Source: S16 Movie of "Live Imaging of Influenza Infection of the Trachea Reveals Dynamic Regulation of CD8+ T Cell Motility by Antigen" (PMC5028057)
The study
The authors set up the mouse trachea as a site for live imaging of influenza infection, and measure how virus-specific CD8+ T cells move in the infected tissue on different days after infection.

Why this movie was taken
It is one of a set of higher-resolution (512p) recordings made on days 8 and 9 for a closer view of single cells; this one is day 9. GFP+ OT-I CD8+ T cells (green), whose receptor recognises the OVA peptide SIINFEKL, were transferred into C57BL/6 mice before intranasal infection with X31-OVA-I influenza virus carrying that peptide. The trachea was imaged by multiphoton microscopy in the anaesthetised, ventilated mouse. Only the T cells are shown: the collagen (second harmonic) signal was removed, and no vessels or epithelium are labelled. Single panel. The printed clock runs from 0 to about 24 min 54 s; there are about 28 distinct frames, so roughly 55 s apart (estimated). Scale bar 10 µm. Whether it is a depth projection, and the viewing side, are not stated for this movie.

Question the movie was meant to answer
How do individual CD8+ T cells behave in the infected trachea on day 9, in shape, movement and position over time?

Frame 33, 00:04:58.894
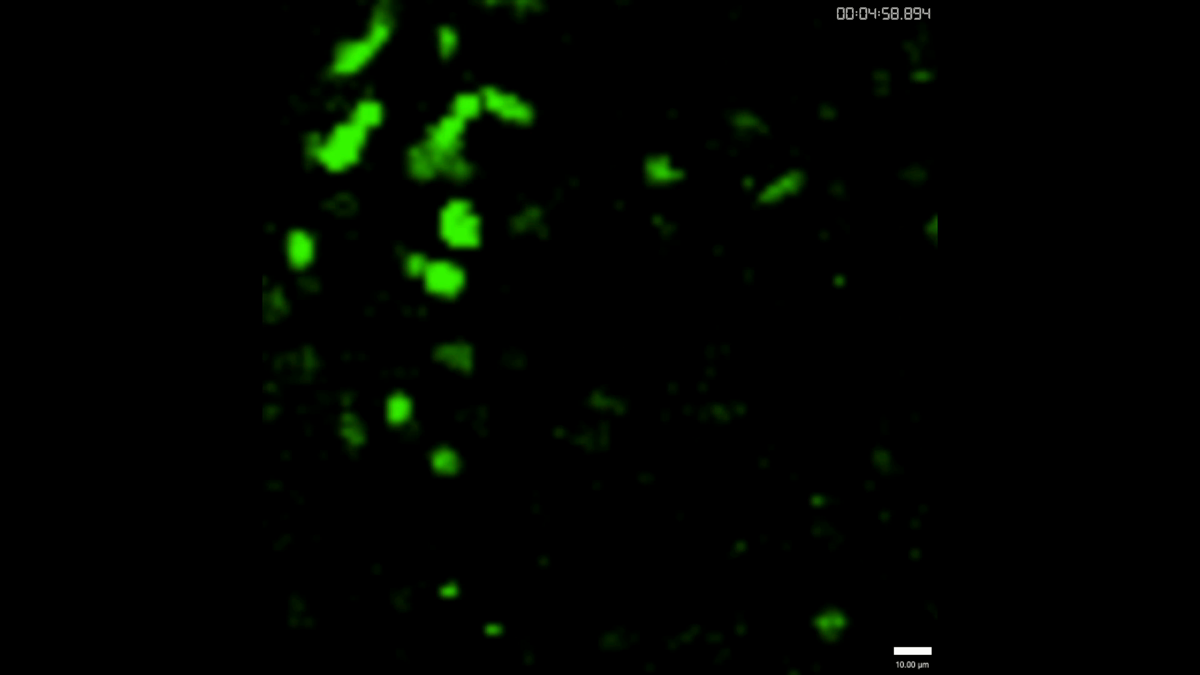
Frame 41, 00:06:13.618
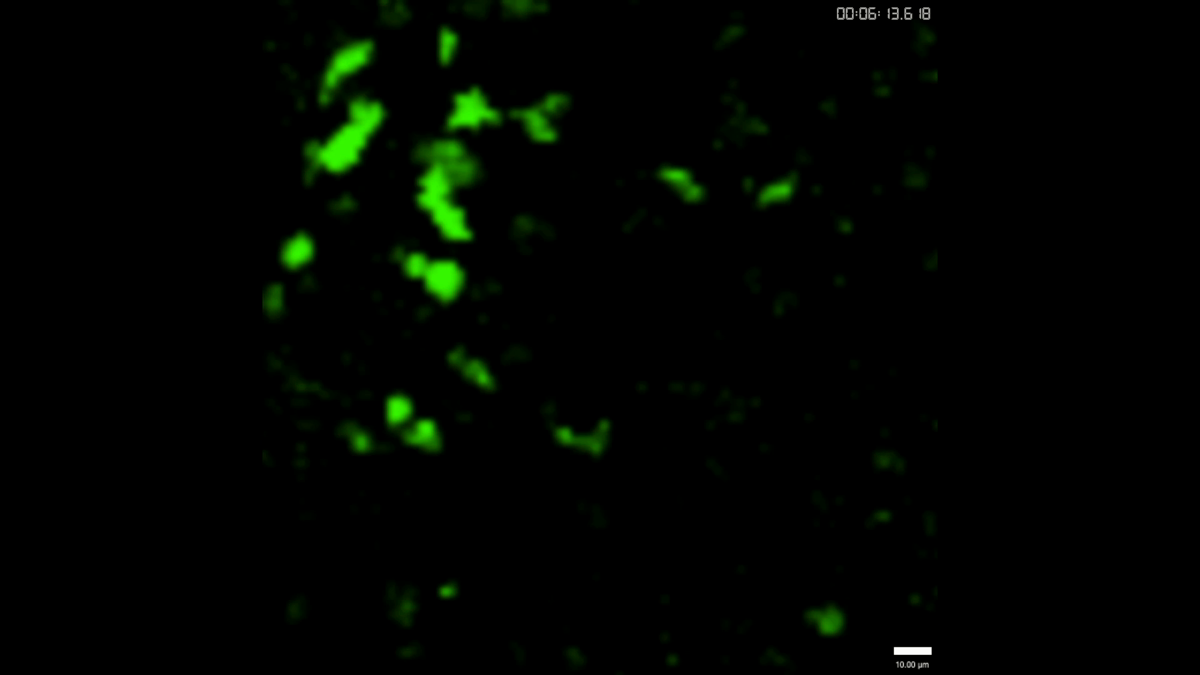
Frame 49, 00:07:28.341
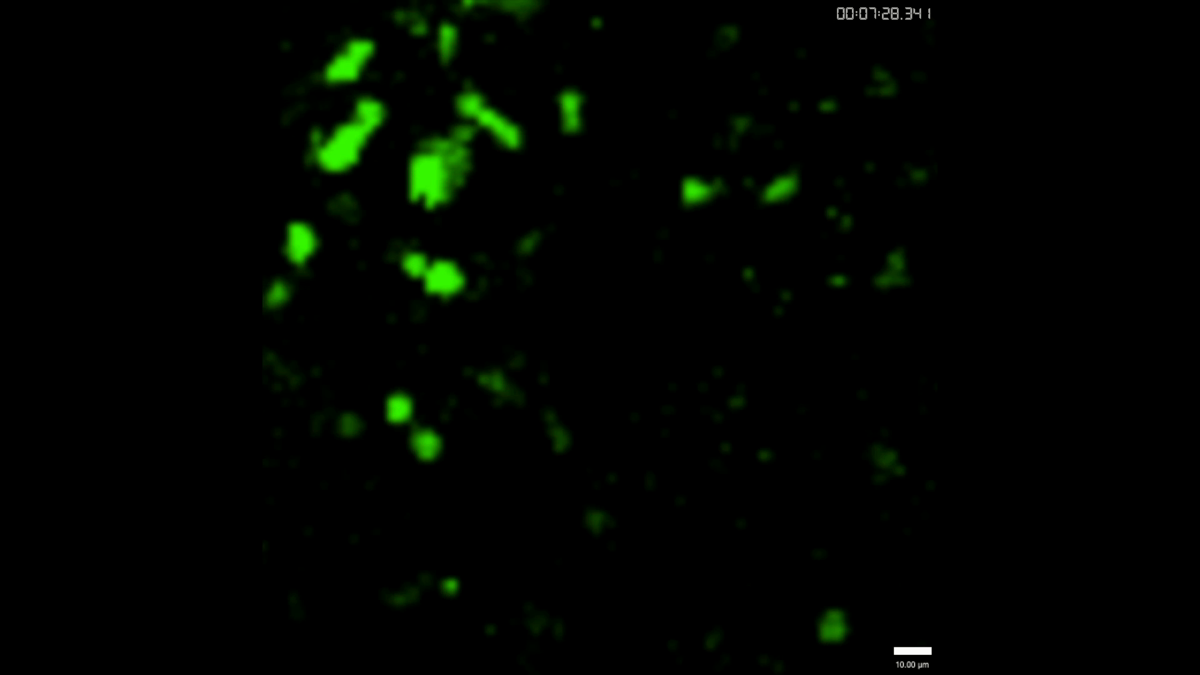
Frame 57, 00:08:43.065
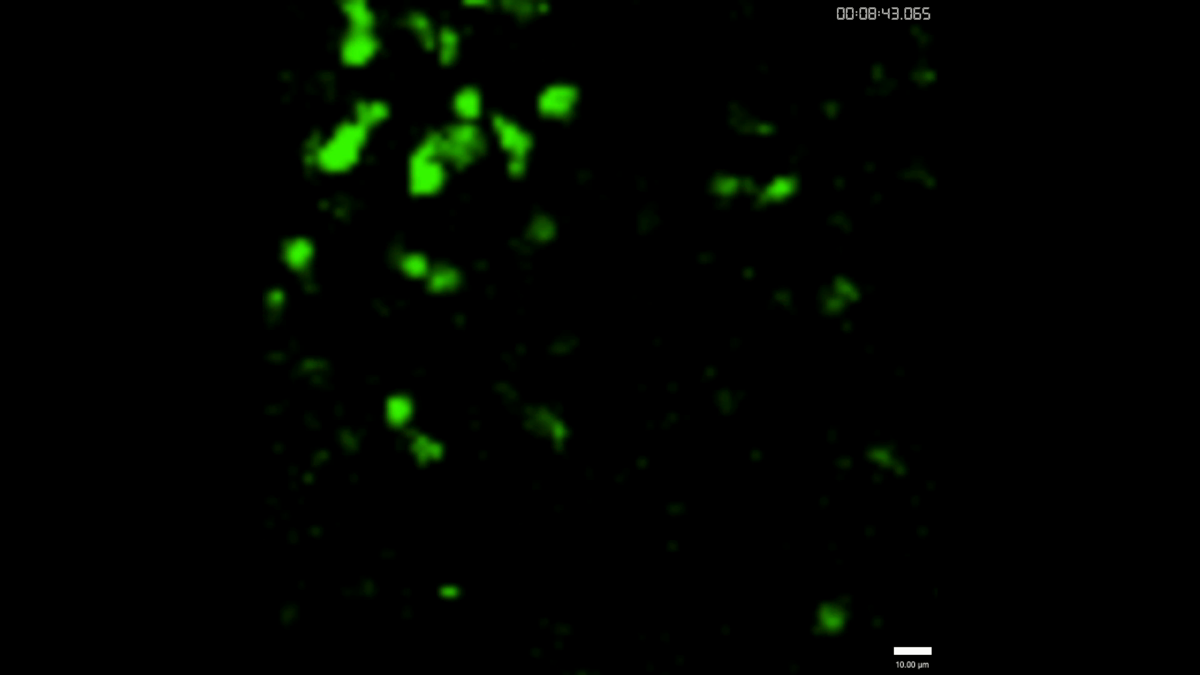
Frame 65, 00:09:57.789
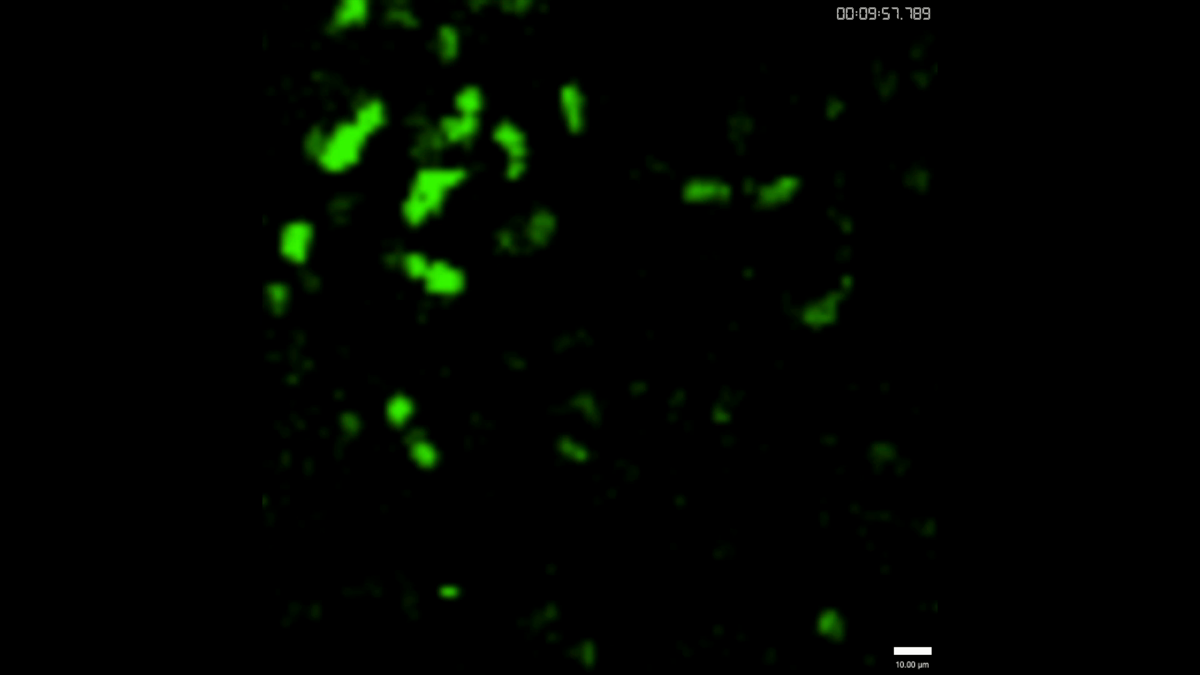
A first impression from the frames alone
A far-edge T cell appears to run out and back twice along one curved lane about 40 µm long. The notes describe this region as separate events: a departure, a fade, a fast far-edge crawler. Read across the whole movie, the positions fall on one lane. A cell is at the extreme edge near 04:58, further in at 07:28, deepest near 09:57, back at the edge by 14:57, deepest again near 21:10, and then turns outward. The slender cell seen at 00:00 also lies on this line. Contact-sheet estimates put the lane at about 40 µm, well beyond the 18 µm range of the other shuttler, so 'lively but local' may understate how far cells range. Retracing suggests a physical or adhesive track such as a fibre bundle, small vessel or basement-membrane groove, or a path the cell itself opened (inference). The identity link is weak where the cell dims around 12:27-17:26, so several cells using one lane would look the same. That would be equally interesting.

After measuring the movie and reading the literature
One T cell retraces one curved lane
In a flu-infected mouse windpipe, one killer T cell ran in and out along the same curved path about 45 micrometres long, staying within about 2 micrometres of its earlier route where the runs overlapped; whether a fixed tissue track guides it was not tested.

What could not be tested comes first: this movie has no depth, vessel or matrix signal, so nothing here shows what, if anything, guides the cell. The finding rests on one cell in one movie.

On day 9 of infection, when virus has just been cleared, the source paper finds CD8 T cells in the trachea moving fast but ending up close to where they began. The first reader proposed that one cell at the far edge does this by running in and out along one curved lane.

The movement is real. There are 21 time points, 74.7 s apart. From 07:28 to the end, one cell-sized object occupies that region in every frame, amid static specks. It runs in, out to the field edge, in again, and starts outward: 118 µm of path for 19 µm of net displacement, over about 47 µm of lane. Where passes overlap they differ by 0 to 1.8 µm. The earlier part of the claim is not shown: the cell at time zero lies on the lane but is lost by 03:44, and the edge object at 04:58 is a sliver.

Is that more than chance? Walkers with no lane matched the overlap in 0.2-0.7% of runs. A stricter test, keeping the cell's own steps and turns, gave p = 0.0009, about 0.02 after allowing for 22 far-ranging tracks. Against this, the automatically tracked half of the path gave only p = 0.039; the two other reversing tracks over 25 µm in this movie kept to no line; and none of 14 far-ranging tracks in two other movies repeats it at this scale. The second run also goes 9 µm beyond the first, where there is nothing to compare. The cell dims at one stretch of the lane (p = 0.010 after allowing for choice of zone), but a fixed shadow would do the same, so I do not count it as separate proof.

I accept that this cell retraced its route, and think a path fixed in the tissue likely, at about 60%. Chance or a trail made by cells remains possible.

The paper reports fast, confined movement and reads it as surveillance of local cells; I found no lane in the text and figures I saw. The general idea is known: in inflamed lung, T cells move back and forth, follow vessels, and different cells reuse similar paths, and a review says T cells often backtrack. What is left is a single case in infected trachea, with a caution that a low meandering index can hide a range of over 40 µm. Tracking in the original z-stacks with the second harmonic signal would test it.

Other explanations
(1) Chance overlap by a persistent walker that reverses: seen in 0.2-0.7% of simulations, but one track in 22 was picked after the fact and the automated track is weak. About 20%. 
(2) Path made by the cell itself, or a chemokine trail (neutrophil CXCL12 trails are discussed in the source, which expects them to fade by this stage). Not tested. About 15%. 
(3) Several cells in turn: one cell-sized object in each frame from 49 to 161 with continuous steps argues against; the edge contact at 97-105 and the two-lobed shape at frame 89 leave about 10%, and this overlaps the other readings, since it would still be a shared lane. Between frames 1 and 49 it cannot be told. 
(4) Artefact: drift up to about 1.2 µm is far below the 47 µm lane; frames within a time step are copies but the 21 steps all differ. Merged depths in the 2D render cannot be tested. About 5%.

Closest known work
Nearest: PMC5647329 (opened; T cells in LPS-inflamed mouse lung). Same: some T cells move back and forth for tens of minutes (Fig 4a), often along vessels, and distinct T cells 'tended to move along very similar paths' at different times (Fig 5e). Differs: lung injury not influenza trachea; vessels labelled; path reuse reported for different cells. Left as new: one cell in the infected trachea retracing its own route, n = 1. 
PMC5063845 (opened; review): T cells follow matrix fibres and 'often backtrack'. 
PMC7393769 (opened): Th1 cells follow fibronectin fibres in inflamed skin; no retracing in the passages returned. 
PMC5990596 (opened): T cells follow vessels and fibres in the pancreas. 
PMC5028057 (source, opened): fast but confined day 9 movement, no lane in passages read.

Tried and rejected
Whole second run against the first pass: weak, p 0.01-0.09, because the run goes 9 µm beyond the first pass's inner end. Dimming as a second, independent line of evidence: dropped, since a fixed shadow explains it and the zone was chosen after looking. Automated track as a confirmation: only p = 0.039. A shorter track in this movie (19.4 µm, 8 reversals, p = 0.001) was not counted as a second lane, because it starts beside a second static cell and may hop between the two (inference). Visit-count maps mixed lanes with crowding. S5 cannot resolve the lane width. A column of static specks near x 840 crosses the lane and does not follow it.

